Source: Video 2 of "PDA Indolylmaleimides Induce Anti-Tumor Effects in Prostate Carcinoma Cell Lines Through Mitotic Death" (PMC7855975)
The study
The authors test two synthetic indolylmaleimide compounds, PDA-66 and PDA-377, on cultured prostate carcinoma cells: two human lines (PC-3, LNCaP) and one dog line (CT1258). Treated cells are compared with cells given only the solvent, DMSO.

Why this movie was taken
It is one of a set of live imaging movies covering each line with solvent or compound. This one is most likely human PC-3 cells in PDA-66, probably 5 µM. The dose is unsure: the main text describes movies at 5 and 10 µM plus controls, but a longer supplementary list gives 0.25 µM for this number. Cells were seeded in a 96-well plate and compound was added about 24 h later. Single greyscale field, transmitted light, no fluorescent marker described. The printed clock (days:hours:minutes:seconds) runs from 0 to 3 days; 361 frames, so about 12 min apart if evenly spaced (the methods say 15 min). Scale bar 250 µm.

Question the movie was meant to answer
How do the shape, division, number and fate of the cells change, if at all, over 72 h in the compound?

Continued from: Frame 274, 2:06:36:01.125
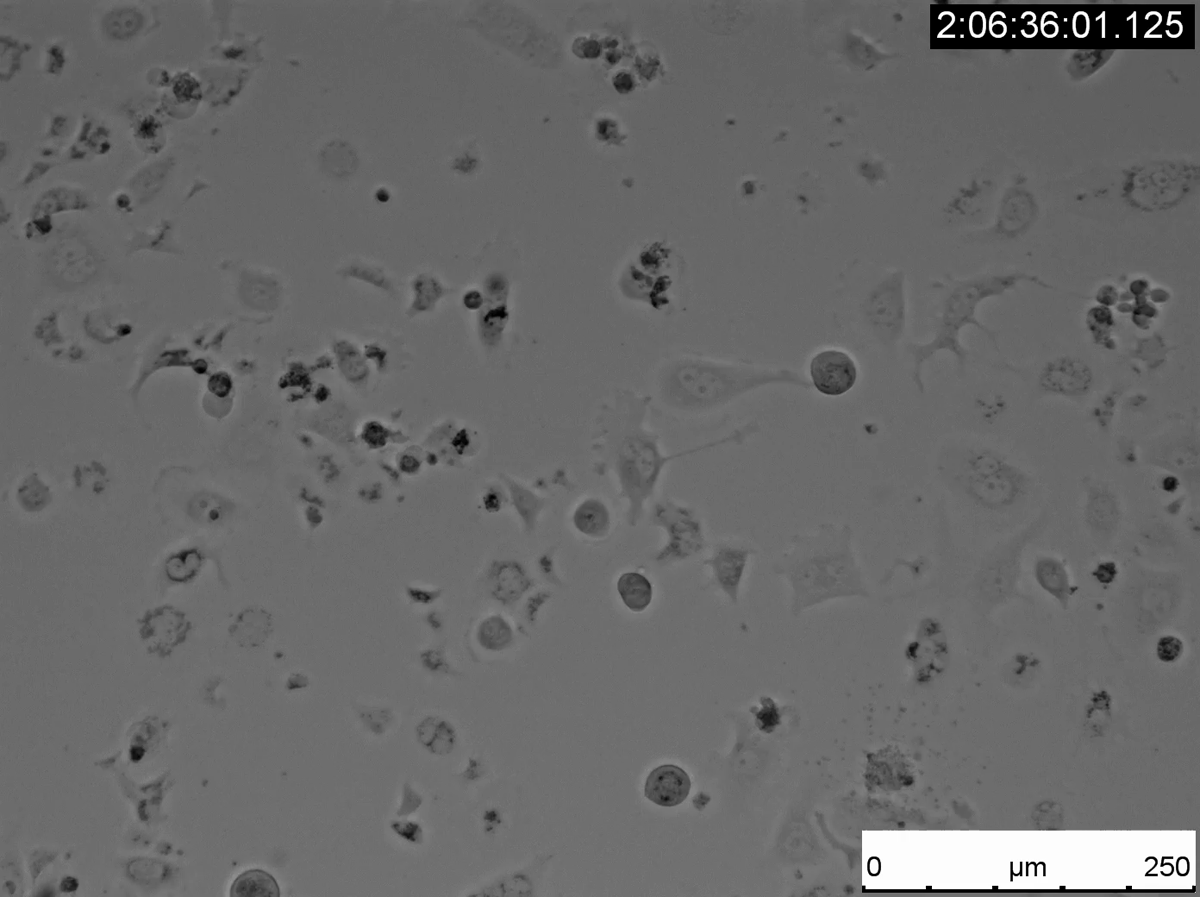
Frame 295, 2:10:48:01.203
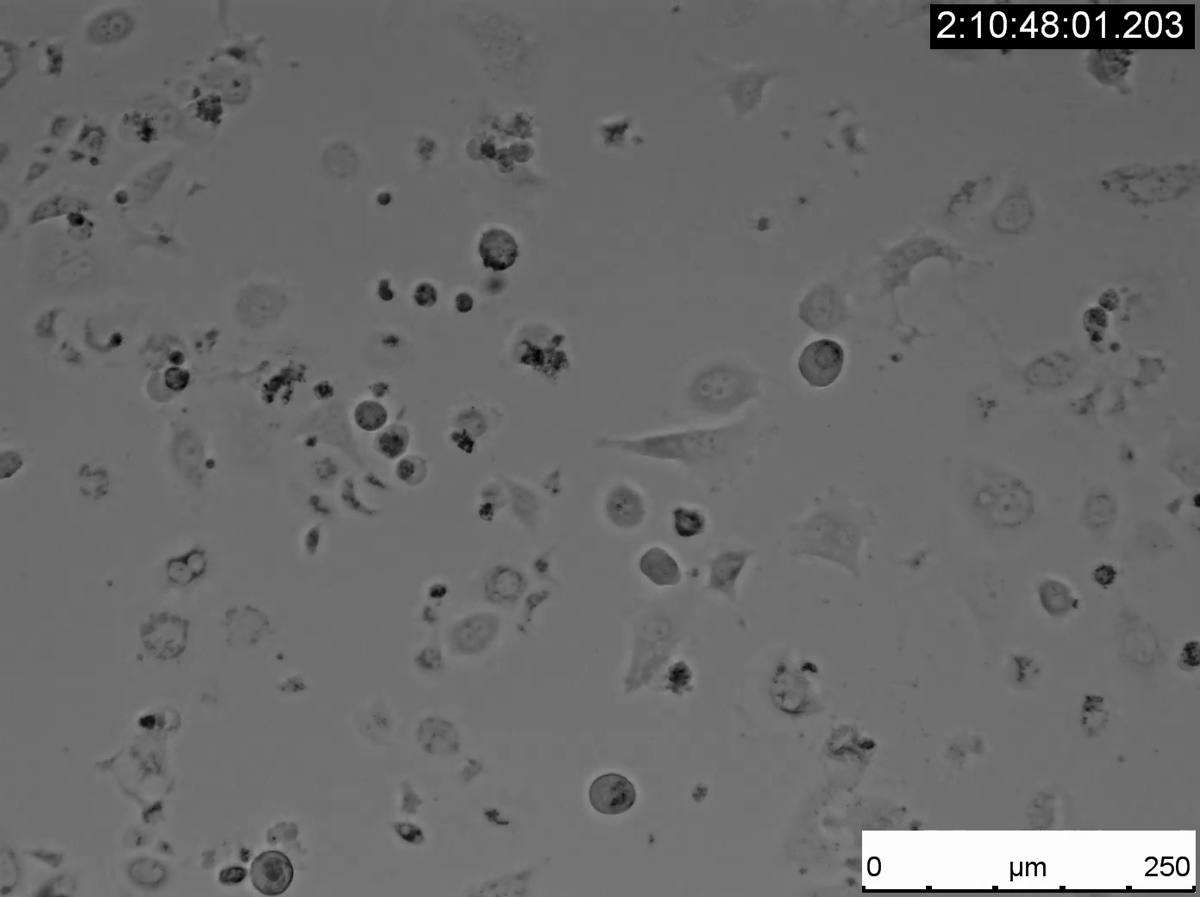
Rounded cells now meet different fates. The large spheres right of centre, near the bottom and at the lower left stay whole for another four hours, so the block on division probably persists in this second wave. The sphere below the centre, round since about 2:04:12, also stays undivided but turns angular and lopsided, as if its cortex contracts unevenly. A smaller central round cell instead re-spreads undivided from 2:07:12, and a pale oval neighbour elongates by 2:08:48, favouring temporary loss of adhesion in these small cells.

Death also continues from the attached state. A granular central cell arches into a crescent, contracts sharply by 2:09:24 and is a compact, dense body by 2:10:00, probably apoptotic. The right-hand clump keeps fewer dense bodies beside faint material, so whether its parts re-spread is unresolved.

Survivors still drive actin-based movement. The cell touching the sphere withdraws its process by 2:08:00, its neighbour fans out and then narrows into a 120 µm spindle, and a flat cell at lower centre crawls roughly 70 µm, apparently towing a dense remnant. I see no normal division.

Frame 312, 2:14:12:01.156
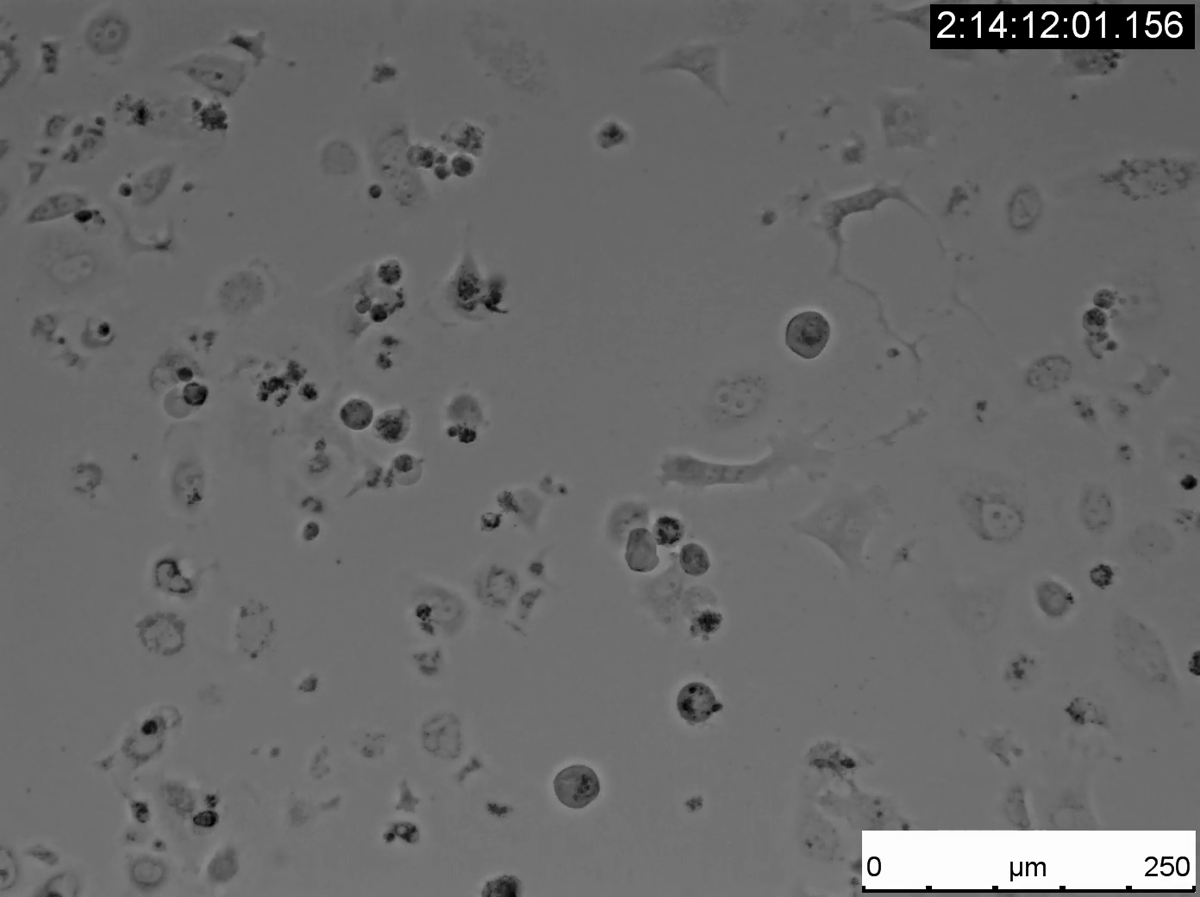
The second wave is now draining the way the first did, with one large sphere leaving the round state in pieces. The loosely attached lower-left sphere, with a dense body riding beside it, is still whole at 2:12:36, a burst of unequal dense and pale bodies at 2:12:48, and scattered soon after. One small piece flattens by 2:14:12, which favours disorderly mitotic exit with limited re-adhesion, though some of its parts may be dying. The spheres right of centre and near the bottom stay whole, for about ten and thirteen hours, so their division still seems blocked. The undivided cell below the centre stretches repeatedly into an oval or bilobed shape.

Entry or detachment continues: a granular lower-centre cell crawls about 70 µm, then rounds abruptly by 2:13:24 with a dense body attached. A small angular cell instead shrinks into a dense, knobbly body by 2:12:00, and although its outline later smooths, it is probably dying.

Survivors remain strongly motile. The pale cell beside the sphere crawls roughly 150 µm, and the spindle cell retracts, leaving a torn-off strip of its process still attached. A clump above the centre now shows a tapered, attached cell, so if it is the one I called dying, that judgement was too simple. I see no normal division.

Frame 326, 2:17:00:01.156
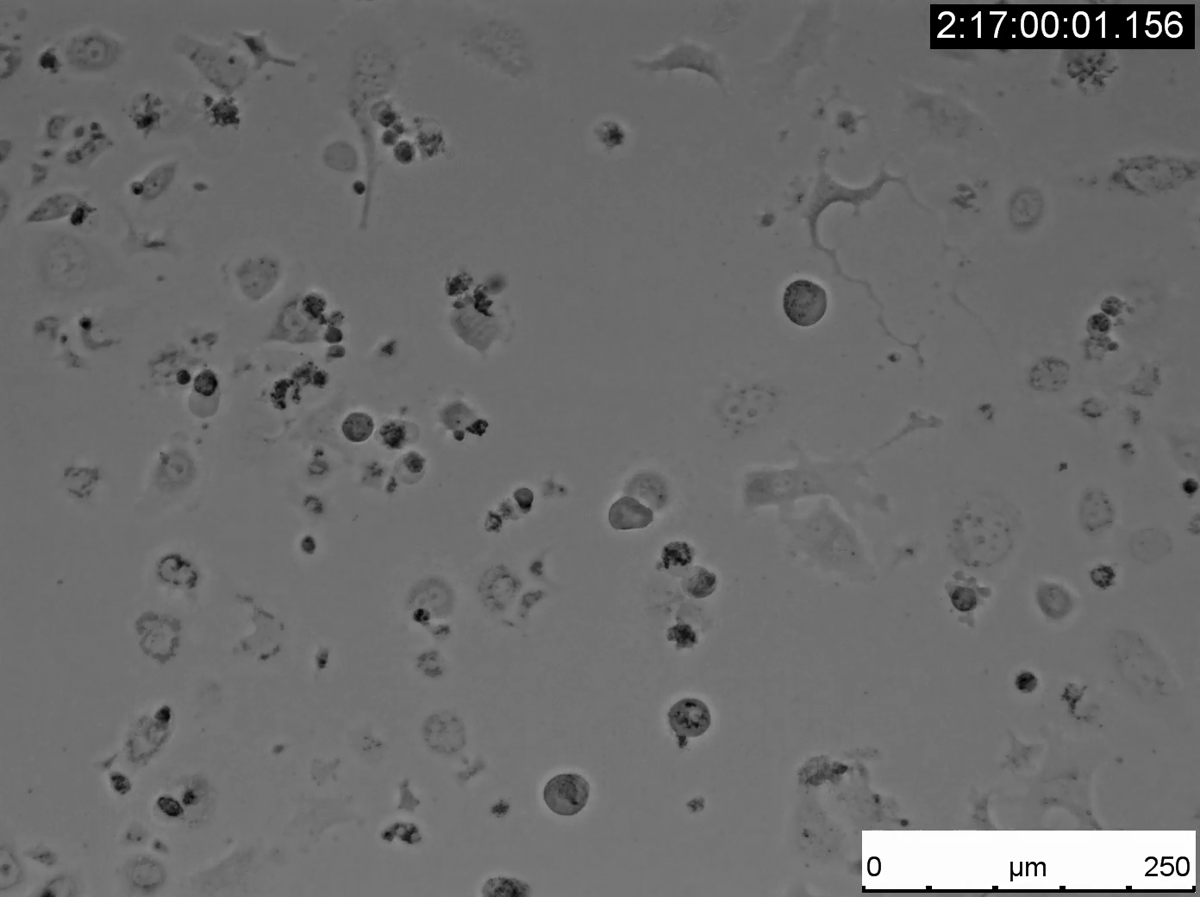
The second block persists in the cells still held in it. The large spheres right of centre and near the bottom stay whole, now for nearly thirteen and sixteen hours, and the lower-centre cell with the dense body stays round for over three hours.

Meanwhile a very thin, flat cell at the lower right contracts into a dense sphere within 12 minutes, by 2:15:00, then puts out irregular blebs from about 2:15:48 and is shedding pale fragments at 2:17:00. So short a round phase fits cortical contraction during early death better than prolonged arrest, though abnormal mitotic exit is possible. Two smaller attached cells, one nearby and one at the centre, collapse into dense bodies by 2:15:48 and 2:16:12, probably dying.

The central oval cell, the one that rounded below the centre near 2:04:12, becomes bilobed, then compact again by 2:16:12, suggesting cortical deformation or a regressed furrow.

Survivors emerge from two clumps on the left and above the centre, where attached cells spread or crawl with dense remnants beside them; this confirms the latter clump holds a living cell. Another at upper left crawls about 60 µm, trailing a 100 µm tail. I see no normal division.

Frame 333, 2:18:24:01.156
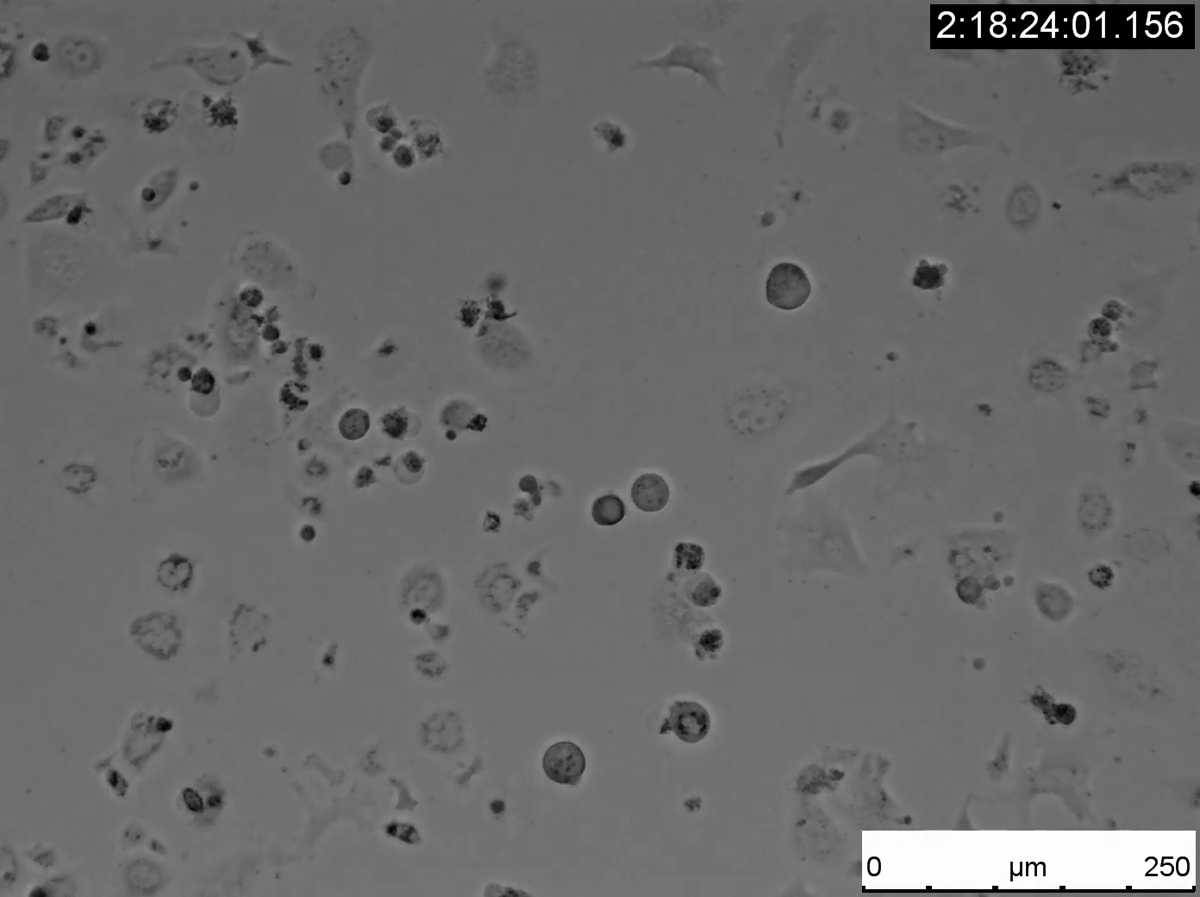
Interphase cells are losing their hold by two routes while the older block persists. In the central pair, the oval cell, undivided for about 14 hours, throws out lobes by 2:17:12, turns angular by 2:17:36, then compacts into a dense sphere by 2:18:24. Repeated shape change within minutes favours actomyosin-driven cortical instability over the regressed furrow I suggested. Its pale, attached neighbour rounds smoothly between 2:17:36 and 2:18:00, so it may be entering mitosis or simply losing adhesion.

The branched cell beside the large sphere instead pulls in its long, thin processes from about 2:17:36. By 2:18:00 it is a dense, knobbly body some distance away, probably dying by apoptosis after its anchors failed.

The two large spheres stay undivided, the one right of centre now for about 14 hours and the one near the bottom for about 17. The lower-centre round cell shows dark material ringing a paler centre, possibly chromosomes or just organelles.

Other survivors still move: the upper-left cell draws in most of its long tail, and the flat cell right of centre narrows into a fan-and-spindle shape. I see no normal division.

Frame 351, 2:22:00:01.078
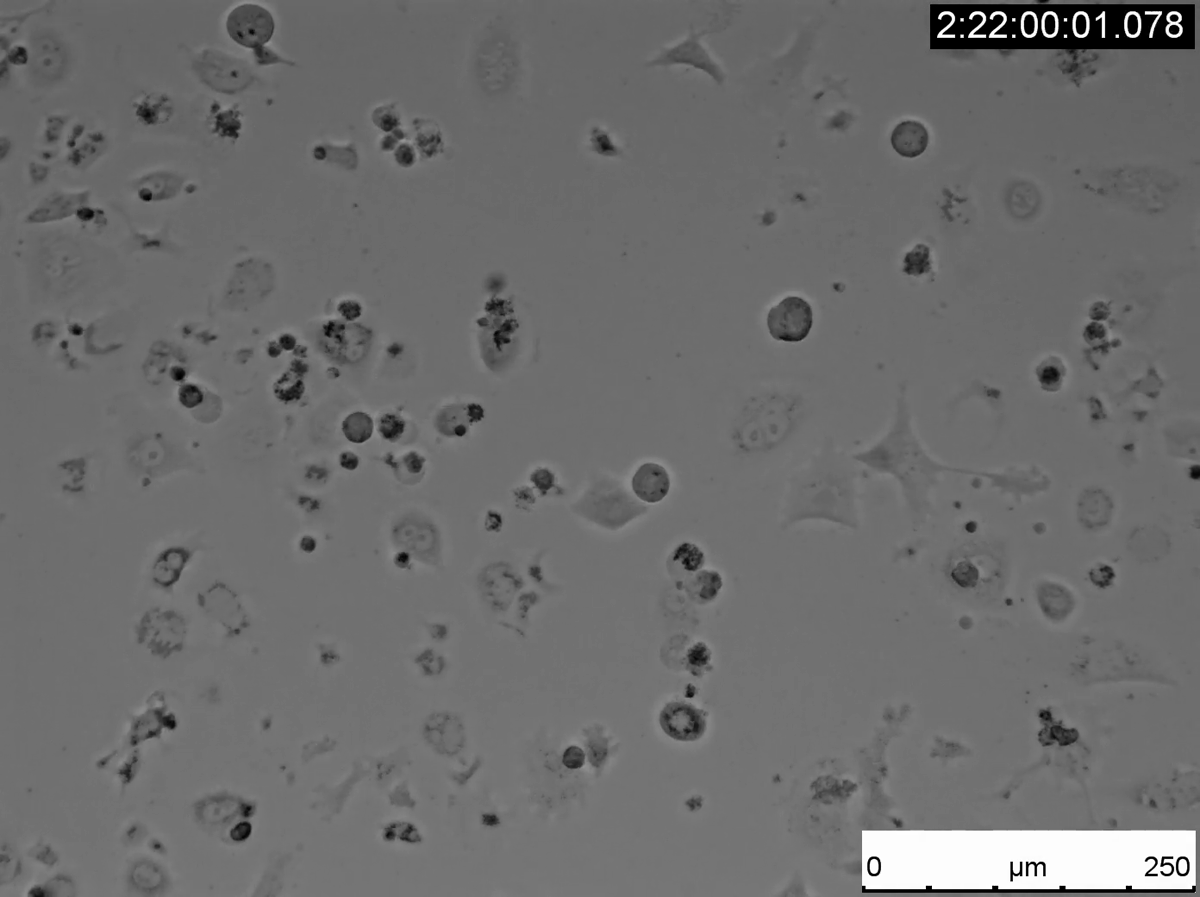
The second-wave arrest releases another cell raggedly while new cells round up. The large sphere near the bottom, round for about 19 hours, bears only a small bleb at 2:19:36, is lobed at 2:19:48 and is a clump of unequal bodies by 2:20:12. By 2:22:00, pale material is spreading beside a dense remnant, again favouring disorderly mitotic exit with partial re-adhesion, although some of its parts may be dying. The sphere right of centre is still undivided after nearly 18 hours, but its outline is now notched. The lower-centre cell also stays round, its dark material forming a clear ring.

A stretched cell at upper right becomes a smooth sphere between 2:19:36 and 2:20:12. A sphere about 36 µm wide at upper left, seen by 2:21:24, is probably the tailed crawler. Either could be mitotic or simply detached.

In the central pair, the dense cell re-spreads undivided from 2:19:00, about 15 hours after it first rounded, so it was alive throughout; either it slipped out of mitosis without dividing, or it had only lost adhesion. Its neighbour has stayed round for four hours. Meanwhile, a granular attached cell at the right collapses into a dense body by 2:19:00, probably dying. I see no normal division.

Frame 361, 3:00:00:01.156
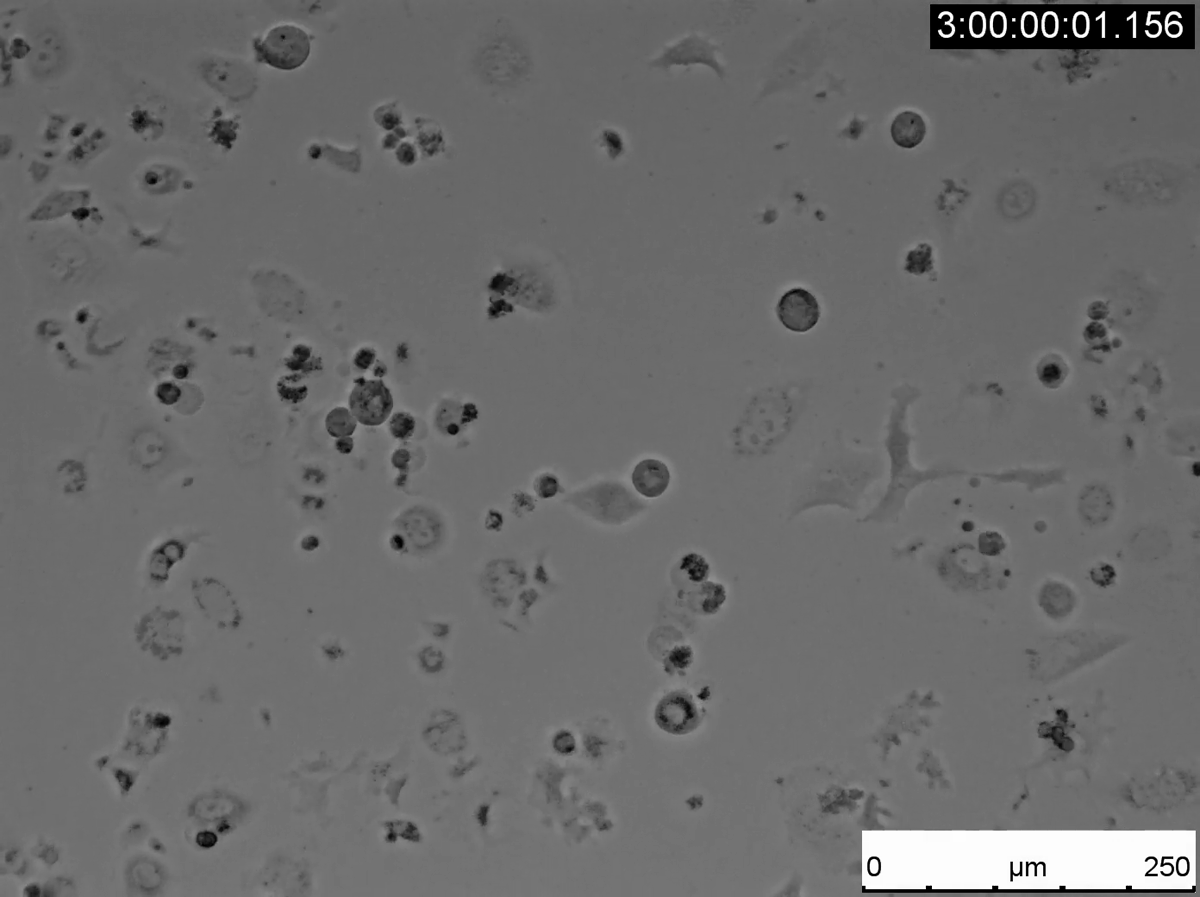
The long block is still in place as the movie ends. The sphere right of centre bulges at 2:22:24–2:22:36, then smooths again by 2:23:00. Its notch was therefore a reversible cortical deformation, and it is undivided after nearly 20 hours. The upper-left, upper-right, lower-centre and central-pair spheres also remain whole.

A granular attached cell in the left cluster stretches and turns ragged from 2:23:00, then rounds into a sphere about 33 µm wide in the last 24 minutes. This may be a polyploid cell entering mitosis, but its jerky retraction fits lost adhesion equally well.

Survivors stay motile: the fan-and-spindle cell right of centre narrows into thin arms, and the clump survivor above the centre shifts roughly 45 µm with its dense remnants.

Over 72 hours I saw no clearly normal division: cells mostly arrested, exited raggedly, then died or persisted as large, probably polyploid cells. In the DMSO movie, most cells that round split evenly within about an hour, and the cells cover nearly the whole field by this time. The contrast supports a compound effect on mitosis, and fits spindle disruption, but spindles are unlabelled and the dose remains uncertain.

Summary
These carcinoma cells normally grip the substrate, crawl, round up for mitosis, split and flatten again. Here they rounded but did not split normally. Mostly flat, attached cells at 0 h gave way to about fifty spheres by 10:24, many held for hours and one for about a day. This fits a spindle checkpoint blocking anaphase, with loss of interphase adhesion probably adding to the count.

From about 8:36, and mainly between 11 h and 1:20:12, spheres broke individually into unequal parts, usually within one or two 12-minute steps. Many parts regained adhesion within an hour or two, favouring slippage or multi-furrow exit; others stayed dense, probably dying. About 15 spheres remained at 1:05:00 and two or three at 1:20:12.

Large, granular survivors spread and crawled, so actin and adhesions still worked. Some collapsed abruptly after hours of attachment, or ruptured. From late on the second day, large spheres appeared again. One broke up after about 19 hours, one re-spread undivided after about 15, and one was undivided after nearly 20 when the movie ended.

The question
Shape and division are clear: flat cells at 0 h became mainly spheres by 10:24, then irregular, flattened cells and pieces by 1:05:00, and I saw no clearly normal division in 72 h. In the matching DMSO movie, most cells that round split into two equal daughters within about an hour. Fate is mixed: dense debris, large attached cells and late spheres coexist at 2:10:48 and 3:00:00.

Number is less direct, because fragments are not whole cells and loose spheres cross the field edge. Still, DMSO cells spread from roughly a fifth of the field to nearly all of it by 72 h, whereas here the area occupied rises only from about a quarter to about half, debris included. Together these contrasts support a compound effect. Two cautions apply. A minority of DMSO cells also stay round for many hours, and at least one leaves raggedly, so a single abnormal sphere proves little; the proportion does. Mitosis, polyploidy and apoptosis are inferred without DNA or death markers, and the dose remains uncertain.

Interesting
First, more cells rounded by 10:24 than a 24–36 h cycle should deliver to mitosis. Interphase cells may be detaching, perhaps through microtubule loss, GEF-H1 and RhoA. A small cell that stayed round for about 23 hours and then re-spread undivided fits the same doubt. I am moderately confident of the excess, less of the mechanism. Phospho-histone H3 staining would separate the classes, and a ROCK inhibitor would test contractility.

Second, some arrested cells align their chromosomes. A lower-left sphere showed a plate-like bar from about 15:00 to 15:36, then broke into several bodies by 15:48, and some parts later spread. A cell at upper right rounded near 1:00:00, formed a compact bar by 1:00:36, then lost it without splitting. Complete spindle loss is therefore unlikely in these cells. Cohesion may fail during the delay, as seen when metaphase is prolonged in other human cells (PMC3149067), or extra poles may form, as with other microtubule drugs (PMC10602348). I am fairly sure of the sequences, unsure of the cause. H2B and tubulin imaging, with centrosome labelling, would test it.

Third, the largest late spheres reach about 33–38 µm, against about 25 µm for most at 10:24. Polyploid survivors may re-enter mitosis without functional p53. Confidence is low to moderate, because some round cells re-spread undivided and one sphere of roughly 40 µm had already formed by 16:36. FUCCI lineage tracking and DNA content, with p53 restored for comparison, would test it.

